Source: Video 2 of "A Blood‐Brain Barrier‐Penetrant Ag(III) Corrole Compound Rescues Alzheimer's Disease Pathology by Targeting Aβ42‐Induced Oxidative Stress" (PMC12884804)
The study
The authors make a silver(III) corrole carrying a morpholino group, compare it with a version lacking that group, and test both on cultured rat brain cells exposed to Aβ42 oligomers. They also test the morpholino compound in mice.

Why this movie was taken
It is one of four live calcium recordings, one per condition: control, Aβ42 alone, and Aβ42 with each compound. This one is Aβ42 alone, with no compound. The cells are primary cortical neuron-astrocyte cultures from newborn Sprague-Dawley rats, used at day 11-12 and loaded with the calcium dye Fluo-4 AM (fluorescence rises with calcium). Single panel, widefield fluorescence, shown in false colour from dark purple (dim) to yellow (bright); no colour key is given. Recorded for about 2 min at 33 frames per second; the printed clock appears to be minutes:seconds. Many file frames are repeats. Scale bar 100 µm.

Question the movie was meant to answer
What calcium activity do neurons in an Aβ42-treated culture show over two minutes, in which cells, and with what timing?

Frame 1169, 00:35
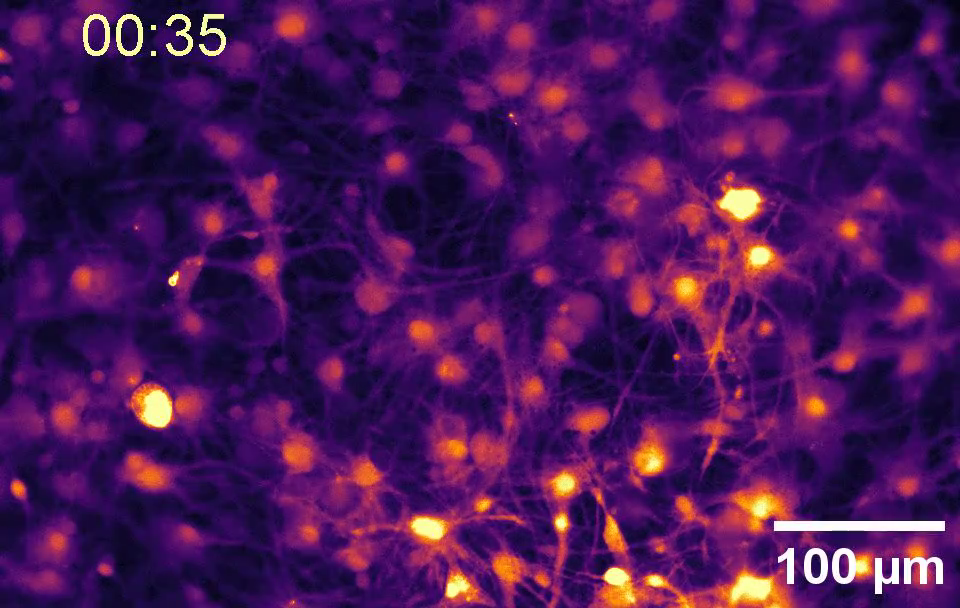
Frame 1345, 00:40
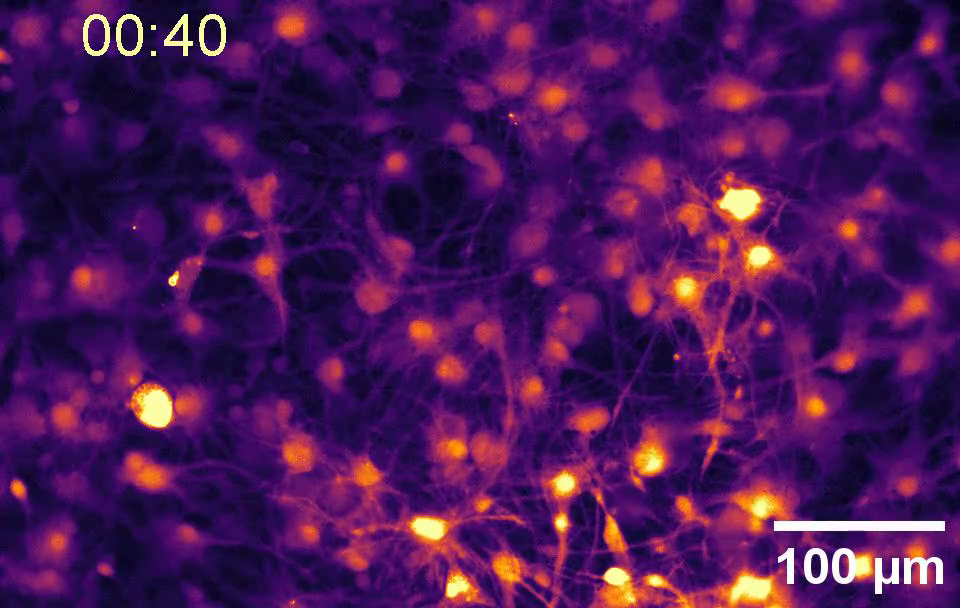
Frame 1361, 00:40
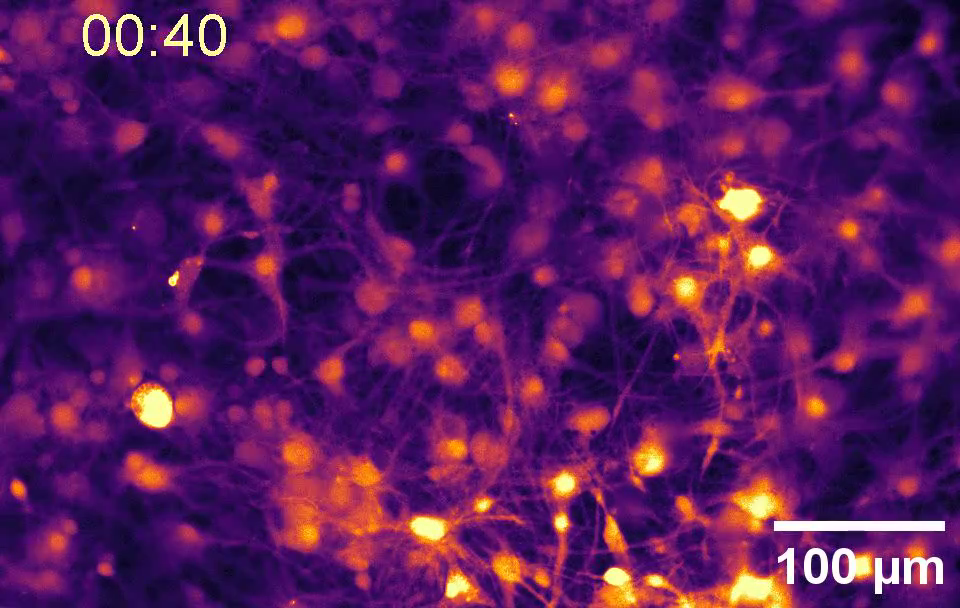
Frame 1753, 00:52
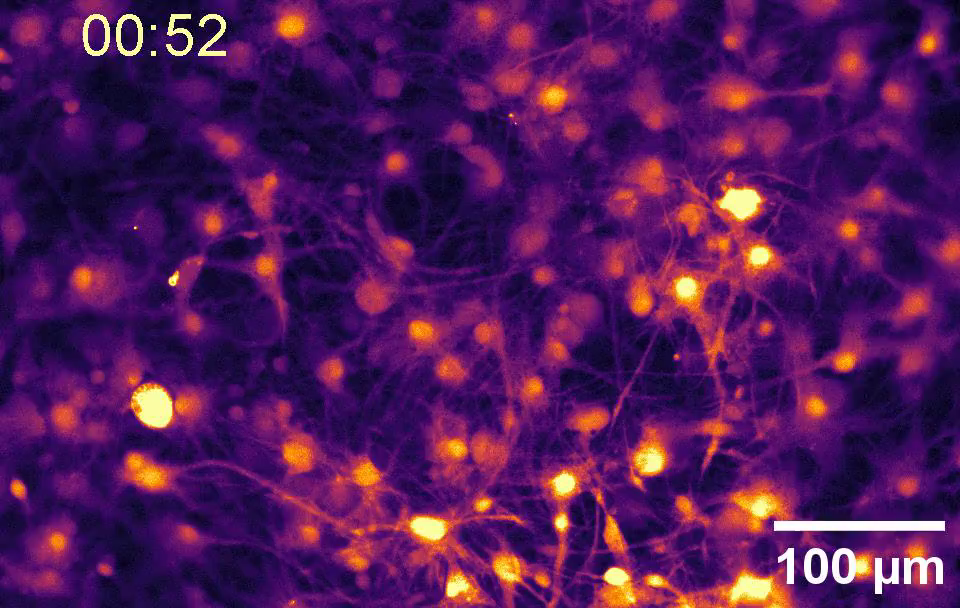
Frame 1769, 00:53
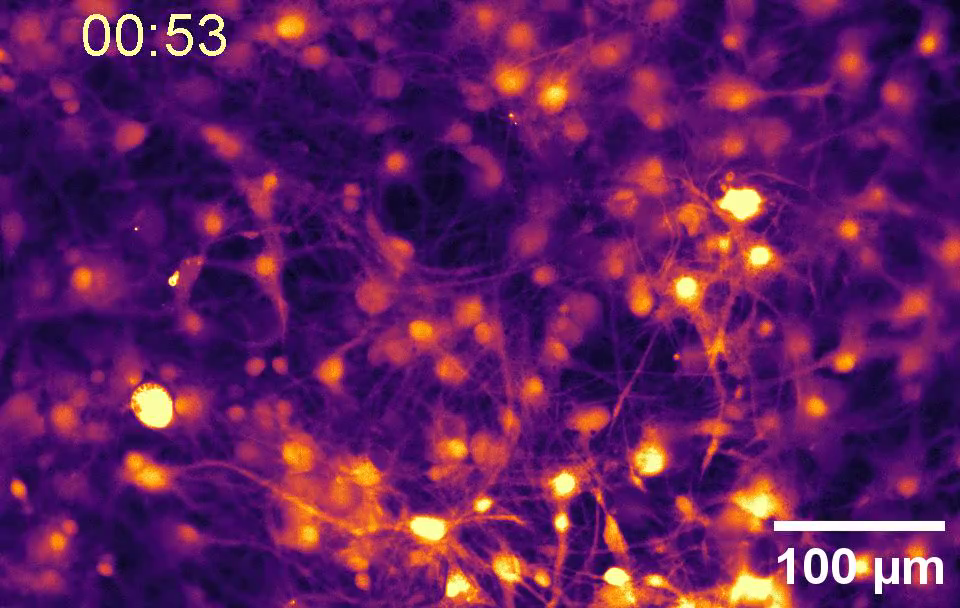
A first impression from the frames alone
A slow calcium rise may travel inward along a process, from the burst-active clumped patch to a distant soma. Seen: a thin line is faintly visible inside the clumped patch at about 33-37 s. The same line becomes distinct back toward the elongated cell between about 44 and 57 s. Only then, at about 57-64 s, does that cell's body climb to saturation, while the process is already less conspicuous at 60-64 s. The distal end lies in the tissue that glows in every shared burst. Inference: repeated burst-released glutamate could load a glial process locally, with calcium then reaching the soma over tens of seconds (roughly 100 µm in 20-25 s by eye). Inward, integrating propagation is known in astrocytes. If real, it would link the fast and slow kinds of activity that the notes treat as uncoupled, with too long a delay to show as a step at burst onset.

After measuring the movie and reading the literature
Process and cell body brighten together, not patch-to-body
In one amyloid-treated rat brain-cell culture, a long cell process brightened and faded about 10 seconds before the cell body it seems to join reached its peak, but the body began to brighten no later than the process, so the signal does not appear to have travelled inward from the burst-active patch.

The tests that would settle cause (cell-type label, receptor block, unsaturated raw data) cannot be run on this file, and the timing test came out against the proposed route.

A long thin process runs from a two-bodied cell into a patch that flashes with network bursts. The first reader saw the process light up, then the body saturate, and proposed that burst-released glutamate loads the far end and calcium crawls inward over 20-25 s.

The event is real. With false colour inverted and flanks subtracted, process contrast rises about threefold from ~44 s, peaks at 55-58 s along most of its length and fades. The body reaches the display ceiling at 58-62 s and its unsaturated rim peaks at 68-69 s. So the process peaks about 10 s earlier.

The direction fails. The body begins no later than the process: process 45-47 s, body core 39-47 s depending on baseline, rim 46 s. Before burst 4, half-rise times show no inward order, though the same measurement detects injected delays of 2-8 s and, in a longer window, 20 s. The line in the patch at 33-37 s is standing structure emerging from burst haze.

One measurement resists full simultaneity. Over the whole event, mid-process leads both ends by ~6 s, even after haze correction. The inner half therefore runs toward the body, but the patch half runs away from it. This may be two-way spread, or a changing mix of a slow ramp and a post-burst step; one event cannot decide.

Counts limit wider claims. The process steps up after 2 of 8 bursts. Among hand-traced processes in this movie, 4 of 6 scorable ones peak before the body rim, two of one cell do not, and one was still rising at the end; 0 of 7 start before the body core, which saturation biases early, and 3 of 7 start before the rim. Slow rises also recruit the field from right to left (153 sites, rho -0.57), so lateness on the left needs no conduit.

The other three movies give no repeat: no field-wide bursts, fewer slow rises, and one Video 3 cell with body before line, if joined.

The source paper counts peaks in neuronal ROIs; Figure 6, the calcium Methods and the supplement contain nothing on processes. Process-to-soma calcium is established in identified astrocytes (PMC11089000; PMC11649242), and astrocyte waves of similar speed in culture (PMC5640625). Seen: a process peaking before its apparent body. Inferred: fast clearance from a thin process, and that the two are one cell. This is a modest example of known behaviour.

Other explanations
(1) Two-way spread from mid-process, ~55-75 µm from the body, ~8-9 µm/s. For: V in half-rise and peak times survives haze regression. Against: ramp and step are each nearly simultaneous, so a changing mix could produce the V; decay shows no gradient; 1 event. ~20%.
(2) Line and body are different cells, or each body owns one branch, recruited in sequence. For: widefield overlap, two bodies, upper branch peaking ~57 s and lower ~60 s. Needs a membrane or single-cell label; cannot be tested here. ~20%.
(3) Inward travel from patch to body over 20-25 s, as proposed. For: process peaks first; inner half runs soma-ward; steps after bursts 3 and 4. Against: patch half runs the other way, body not later to start, 6 of 8 bursts evoke nothing. ~5%.
(4) Artefact. The event itself survives local background subtraction and is plain in the frames, but saturation, burst haze and glow shape the order seen by eye. Light- or dye-triggered slow rises cannot be tested here; fluo-4-induced 10-100 s spikes are reported in suprachiasmatic neurons (PMC2835761).

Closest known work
Nearest opened: PMC11089000 (passages), astrocyte calcium moving from distal processes to soma over seconds in mouse hippocampus, with some events fading before the soma. Same: process leads body in peak. Differs: identified astrocytes in vivo, many cells; here an unidentified cell in culture without a distal-to-soma sequence. PMC11649242 (opened, passages): responses start in the arbor and reach the soma if >~23% of it is active. PMC10278990 (abstract only): process first, soma then larger, as integrator and amplifier. PMC5640625 (opened, passages): mechanically evoked intercellular astrocyte waves in culture, 9-23 µm/s, like the ~12 µm/s field gradient. PMC2835761 (opened, passages): fluo-4-induced slow spikes. PMC4547083 (opened, passages): dendrite-soma differences under excitotoxic load, no such timing seen. Left as new: only a possible mid-process start in an Aβ42 culture, seen once.

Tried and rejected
Patch-to-body delay of 20-25 s: rejected with injected-delay controls; the 20 s injection in the 9.5 s window was uninformative and redone in a longer one. Patch line at 33-37 s as a new signal: standing structure. Peak gradient alone as proof of travel: decay shows no gradient and soma glow biases the near end. Process-before-body as a general rule: 4 of 6, so not general. General burst coupling: 2 of 8. Technical failures: peak script (rerun 21), haze regression (rerun 32), comparison cells misplaced in a check (only its two-body and burst rows are used; redone). In a check part of the long right-hand process of the cell at 402,249 shows a kink in the trace and is less reliable. Searches on delayed calcium deregulation and dendritic waves found nothing closer. Cannot be run here: cell-type label, unsaturated raw data, receptor block.

